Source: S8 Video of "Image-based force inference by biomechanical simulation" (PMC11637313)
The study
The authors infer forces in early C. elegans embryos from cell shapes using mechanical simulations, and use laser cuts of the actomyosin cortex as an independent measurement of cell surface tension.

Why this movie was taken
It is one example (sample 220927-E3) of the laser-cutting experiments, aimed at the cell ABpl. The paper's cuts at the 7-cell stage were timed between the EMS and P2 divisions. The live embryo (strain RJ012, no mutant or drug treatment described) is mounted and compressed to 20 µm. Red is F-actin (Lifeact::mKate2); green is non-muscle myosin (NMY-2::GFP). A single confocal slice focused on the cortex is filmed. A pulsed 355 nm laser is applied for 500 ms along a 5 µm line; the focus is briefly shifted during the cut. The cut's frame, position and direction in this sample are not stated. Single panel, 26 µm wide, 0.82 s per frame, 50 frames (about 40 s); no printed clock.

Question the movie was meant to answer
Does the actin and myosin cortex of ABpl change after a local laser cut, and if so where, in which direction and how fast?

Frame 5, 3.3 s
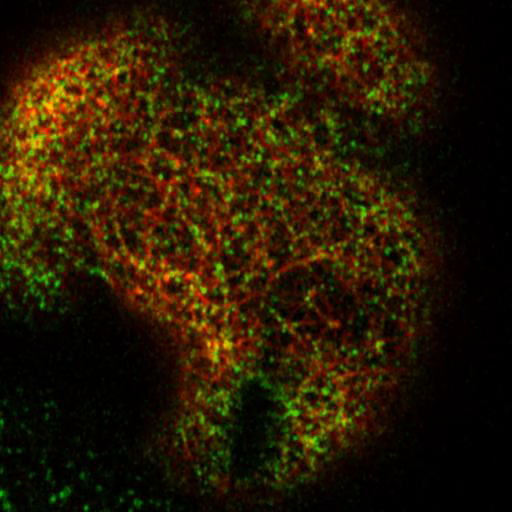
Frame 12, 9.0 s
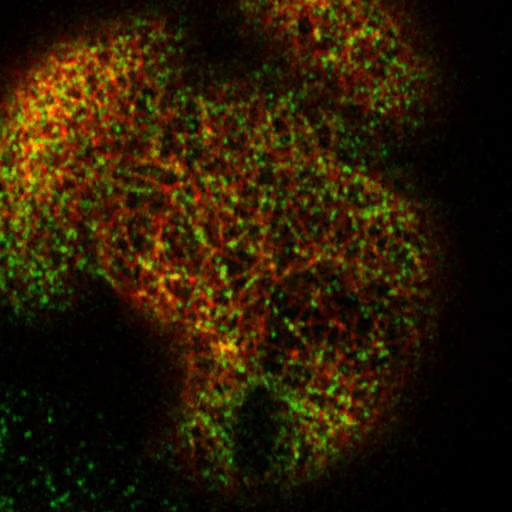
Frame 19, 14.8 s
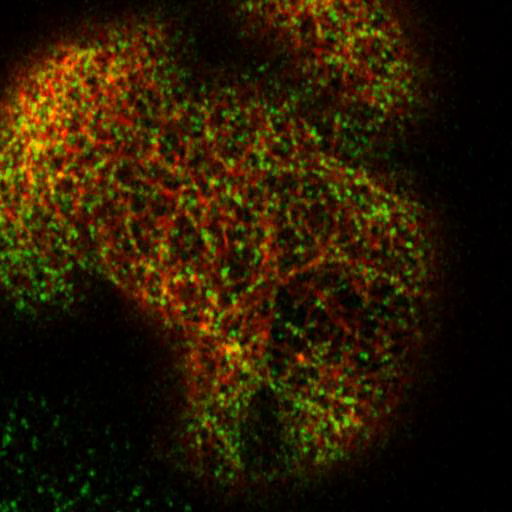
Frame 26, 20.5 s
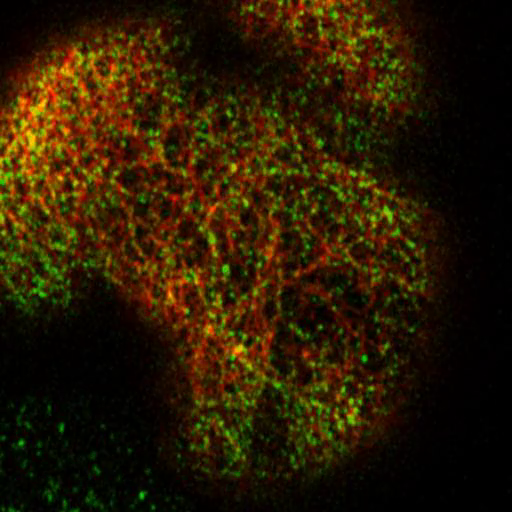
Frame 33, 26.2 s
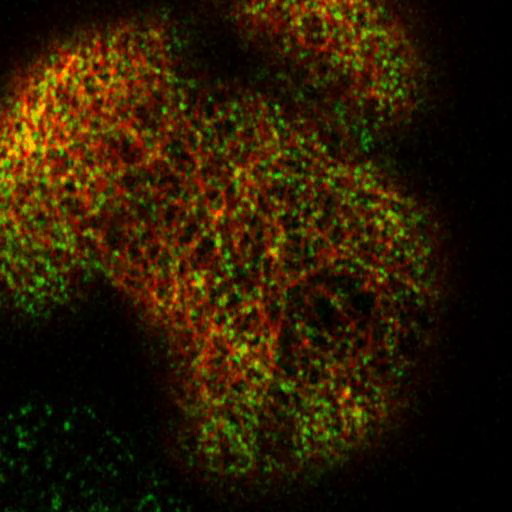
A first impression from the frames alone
Lifeact-depleted fringe around the cut keeps its myosin for tens of seconds. Seen: before the cut this end carries both markers. From frame 5 the tissue around the gap is NMY-2-dominated, and a fairly sharp border between Lifeact-rich and NMY-2-rich cortex is still visible late in the movie. Established: Lifeact usually exchanges with F-actin within seconds, so bleaching of bound probe alone should be replaced quickly from the cytoplasm. Inference: actin may really be thinned (severed, or depolymerised from new ends) while NMY-2 stays on residual filaments or in clusters at the membrane. This is counterintuitive, because myosin is thought to need actin to stay cortical. It also matters for the assay, since recoil is then measured in cortex whose actin has changed well outside the laser line. The notes report the same fringe in ABpr and zygote cuts, so it is probably general to cutting rather than specific to ABpl.

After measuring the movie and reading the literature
Cutting laser dims the actin label near cuts
In all five filmed cuts of worm embryo cells, the red actin marker dimmed more than the green myosin marker around the laser hole, probably because the laser bleached the red label, although real thinning of actin has not been ruled out.

A C. elegans embryo cell's cortex was cut by a UV laser. The first reader saw a rim round the hole that lost the actin marker but kept myosin, and suggested real actin loss. What decides the cause (swapped tags, a second actin probe, a dose too weak to cut) was not filmed, so the cause remains untested.

The rim itself is real: it is in 5 of 5 filmed cuts, on 10 of 10 margins. In this movie red falls to 0.49 and green to 0.77 in a ring up to 1.5 µm outside the gap, a red/green ratio of 0.64; the other cuts give 0.49 to 0.87, weakest in S5. Of 200 rings placed elsewhere in each movie, none reached the real value, and nothing changed before the cut. Myosin label also drops, only less. Two details fail. The rim is symmetric, and part of the late colour border was there before the cut.

Dimmed label fits better than lost actin, on three grounds. First, timing: the rim is there at once in every movie and does not widen in 8 of 10 margins. Second, place: red is below green just beyond 10 of 10 cut tips, where cortex recoils little. Third, pattern: the red meshwork keeps its relative contrast in 5 of 5 movies; simulated haze or patchy filament loss in three of them would have changed it strongly. Bundles thinned evenly would pass this test.

Several results go the other way. Red returns slowly, 0.49 to 0.66 in about 37 s, and not at all in S5, although Lifeact binds weakly and transiently. Two of 10 margins do widen. Two of 10 tips lose the effect beyond 0.75 µm, and in S4 the rim is wider sideways than at the tips. Red texture matches its pre-cut state slightly less well in the rim than far away in 4 of 5 movies. I therefore give bleaching or a dark state about 70%, and true even thinning about 17-20%.

The source paper shows the rim in Fig 3A without comment; I found no bleaching control in its Methods or appendix passages. The nearest paper opened, PMC5673306, separated bleaching from cutting in human cells but did not compare the two markers round a cut. What is left as new is a measurement: in these five cuts of this one strain, the red actin probe dims more than the green myosin. It cautions against reading Lifeact brightness beside a fresh cut as actin amount. Whether recoil speeds are affected was not tested.

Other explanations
Real, uniform thinning of F-actin with myosin retained: about 20%. For: slow red recovery in the ring, none in S5; two margins widen; wider sideways in S4. Against: rim present within one frame in 5 of 5, at the tips, with the red pattern kept in 5 of 5. Not excluded.
Recoil moving actin away: under 5% as the cause. Recoil should carry both markers and be least at the tips, yet 10 of 10 tips show red below green. It may broaden the rim sideways, as in S4.
Focus shift or chromatic offset: about 2-3%. The brightness step at frame 5 is real (red -17%, green -11% of the frame), but 0 of 200 rings away from the cut in each of 5 movies matched the real ring.
Photoconverted mKate2 or crosstalk adding green: minor here. Dim-green percentiles in the fringe fall to 0.59-0.80 in this movie, as outside (0.68-0.91). In S4 (0.97-1.01 against 0.78-0.85) and S7 (0.99-1.02 against 0.83-0.90) the 10th-50th or 10th-25th percentiles stay high, so a contribution there is possible and untested.
Pre-existing NMY-2-rich region: explains part of the late border, not the step at frame 5.

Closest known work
Nearest: PMC5673306 (opened by keyword): human RPE1 cells, pulsed-laser cut of LifeAct-mCherry cortex, with a separate 488 nm bleaching control on actin-EGFP that recovers without outward movement. Same issue of bleaching versus cutting; differs in laser (915 nm), cells and in not comparing actin and myosin intensity round a cut, in the passages read.
PMC8484649 (opened by keyword): same laboratory, strain RJ012 and 355 nm laser, E and MS cells, 300 ms over 4 µm; reports recoil and repair. No rim or bleaching control in the passages read; its figures were not inspected.
PMC7717565 (opened by keyword): Lifeact binds F-actin with micromolar affinity. PMC9878614 (opened by keyword): transient LifeAct-14 binding, in vivo rates not calculated. PMC6226289 (opened by keyword): same marker pair in zygotes, no cutting passages found.
Left as new: only the measurement that the red probe dims more than NMY-2::GFP around 5 of 5 cuts. Searches 21-29 and 33 were read as titles/openings and showed no description of it; that is a limited search.

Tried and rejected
Asymmetric fringe: not found. Spread as a sign of depolymerisation: absent in 8 of 10 margins, present in 2. Exponential fits of red recovery mostly hit parameter bounds, so no time constant is claimed. R/G recovery is an incomplete measure: in S6 it reaches 1.11 partly because green falls (0.84 to 0.65), and in S5 it goes down (0.87 to 0.77). Regressing post-cut green on pre-cut red for photoconversion: fringe weights only slightly above far in most movies (0.08-0.14 against 0.09-0.11 here; 0.23-0.30 against 0.16-0.19 in S4), inconclusive. Red-green correlation rises in the innermost fringe in 4 of 5 movies and falls in S7; not interpreted. Green contrast falls in the S4 fringe (0.44 to 0.30) and slightly in S7 (0.46 to 0.38), unexplained. Gap-core contrast was dominated by gradients and not used.

